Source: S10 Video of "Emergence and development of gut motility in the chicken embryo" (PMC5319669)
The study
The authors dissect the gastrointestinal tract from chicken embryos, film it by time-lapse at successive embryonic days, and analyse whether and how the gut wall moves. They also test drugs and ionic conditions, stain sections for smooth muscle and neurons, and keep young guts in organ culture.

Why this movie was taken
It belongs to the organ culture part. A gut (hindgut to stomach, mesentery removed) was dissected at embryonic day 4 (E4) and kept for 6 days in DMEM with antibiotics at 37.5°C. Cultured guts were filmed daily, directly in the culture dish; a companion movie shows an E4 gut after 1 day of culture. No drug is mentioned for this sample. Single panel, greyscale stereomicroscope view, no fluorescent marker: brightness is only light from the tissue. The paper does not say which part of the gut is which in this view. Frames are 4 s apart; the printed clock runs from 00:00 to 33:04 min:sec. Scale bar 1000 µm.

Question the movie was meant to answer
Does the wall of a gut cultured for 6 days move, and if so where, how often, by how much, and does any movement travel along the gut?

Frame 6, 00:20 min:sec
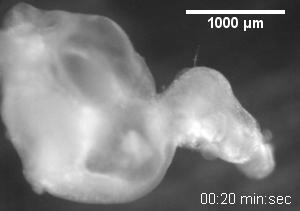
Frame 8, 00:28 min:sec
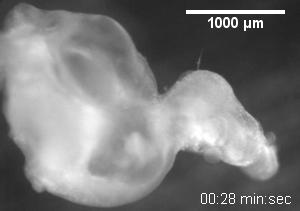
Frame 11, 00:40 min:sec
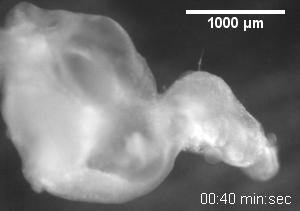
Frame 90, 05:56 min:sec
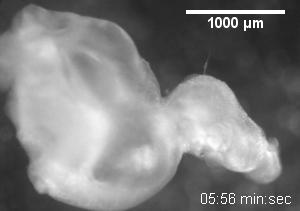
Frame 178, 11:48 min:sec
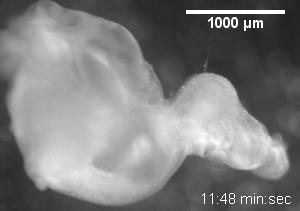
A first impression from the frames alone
Flank contractions may fire on whole multiples of the 38 s swing (about 1:4) without resetting it. The kymograph shows the limb tip reaching outward on a near-metronomic grid, about every 9-10 frames (37-40 s), from about frame 59 to 164. The noted flank contractions at 03:28, 05:56 and 08:20 are 148 s and 144 s apart, close to four swing cycles. The last two fall on or next to grid marks (about frames 89 and 126), and the following marks stay on schedule. This qualifies the summary's statement that no fixed phase could be shown: the flank may be a second, less excitable muscle region that a faster pacemaker recruits only every few cycles. Such n:1 coupling between regions is known in coupled smooth-muscle oscillators. Only three events bear on this, the 03:28 event fits the extrapolated grid less well, and the flank stroke itself pushes the tip outward, so coincidence is partly built in.

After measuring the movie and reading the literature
Gut flank twitches not locked to steady swing
In one cultured chick embryo gut, one wall of the sac gives quick, similar-sized twitches; only 1 of 16 gaps between the 17 clear twitches is close to four cycles of the gut's regular swing, so the suggested "every fourth swing" rule is not supported, although the three early twitches it came from are too few to test alone.

The test the original claim most needs, phase locking within frames 53-164, cannot be run usefully: there are three flank events, and true locking with one-frame jitter would be detected only 30% of the time. The test that can be run, all 17 clear events in the movie, came out against it.

A chick gut taken at E4 and cultured for six days has a broad sac joined by a neck to a tapering limb. Two movements are plain. The limb lengthens and shortens every 36-40 s in frames 55-165, then less regularly. The sac's flank instead dents abruptly, by about 50 um within one or two frames, and relaxes over about five, with nearly constant depth. A second detector based on interior brightness returned the same 17 twitches within a frame, and the raw frames show them. Four smaller ones precede them. Drift or threshold artefact is unlikely.

The first reader suggested that the flank follows every fourth swing. The first two gaps are 4.09 and 3.65 limb cycles; 37% of random triplets cluster as well. Of all 16 gaps, one is near four cycles, three are near any whole number (4.8 expected), and three are shorter than one cycle. Limb phase shows no clustering in three versions (p=0.38, 0.48, 0.42). With 17 events, locking with one- or two-frame jitter would have been found with power 1.0 or 0.74; looser bias, 0.20, would be missed.

Some measurements point the other way. Sac length seemed phase-locked (p=0.003), but the dent itself moves it, and the effect vanished after removal of the dent waveform. Neck width reached p=0.014 in one version and 0.10-0.14 in four others. Tip position put 15 of 17 events in one half-cycle (p=0.02), but the flank pushes the tip, and the effect was lost once that push was removed. No reset of the swing was seen, on three events, which independence also predicts.

My reading, about 70% likely, is no tight locking, with the 4:1 look a coincidence. Separate pacemakers, coupling and tissue identity are untested.

Fig 7a plots one rate for this sample, near 22 mHz, matching the mean swing; the text read does not mention the twitches. The nearest known result, independent cloacal contractions and hindgut waves at E8 (PMC8874353), makes this a cultured example of a known kind. It rests on one specimen; none of four other movies tests it.

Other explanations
1. Loose bias of flank firing by neck or body stretch. For: neck width p=0.014 in one version, tip x 15 of 17 in one half-cycle, p=0.02. Against: neck p 0.10-0.14 in the others and about 0.11 after correction for 8 signals; the tip is itself pushed by the flank, and loses the effect when that is removed. About 17%.
2. Intermittent 4:1 coupling in frames 53-126, lost as the swing becomes irregular. For: gaps of 37 and 36 frames; no reset seen. Against: limb phases 89, 122 and 2 degrees; 37% of random triplets do as well; cannot be tested with 3 events. About 11%.
3. Artefact (drift, focus, threshold). Against: two detectors agree on 17 of 17 events, and raw frames show the dent. About 2%.

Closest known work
Nearest: PMC8874353 (opened). Chick gut: acute cloacal contractions follow hindgut waves at E12 (95.7%) but the two occur independently at E8. Same: abrupt contraction of one region beside regular waves, uncoordinated in young gut. Differs: fresh gut, known anatomy, no culture. Left as new: only a cultured example with phase statistics, n=1.
PMC10245550 (opened): artificial hindgut waves trigger cloacal contractions (average 51.6%), i.e. incomplete recruitment; truly coupled, E12.
PMC12373395 (opened): chick hindgut organoids with different rhythms synchronise after fusion; here, in one piece, no tight locking was detected.
PMC11903454 (opened): caecal regions have their own latent rhythms, faster suppressing slower.
PMC4740389 (abstract only): weakly coupled intestinal pacemaker model; not a test of n:1 locking here.
PMC5319669: source paper, opened.

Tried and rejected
Phase from limb length, distal limb length, tip x, neck width, sac length, sac rotation, limb angle, corner and hump; small p values are listed under observation. My earlier statement that the twitch rate rises is withdrawn: it is 33 mHz in frames 1-30 (4 small events), 4.4 in 31-200 (3) and 11.8 in 201-497 (14), so it varies without a trend. The fast-motion map in other movies was confounded: drifting particles in S9, an exposure/contrast change near frames 10-17 in S11, isolated single-frame spikes in S6. S5 hindgut edge traces gave 4 events and only one usable wave trace (x=100); those at x=130 and 150 failed and x=120 was dominated by slow drift.

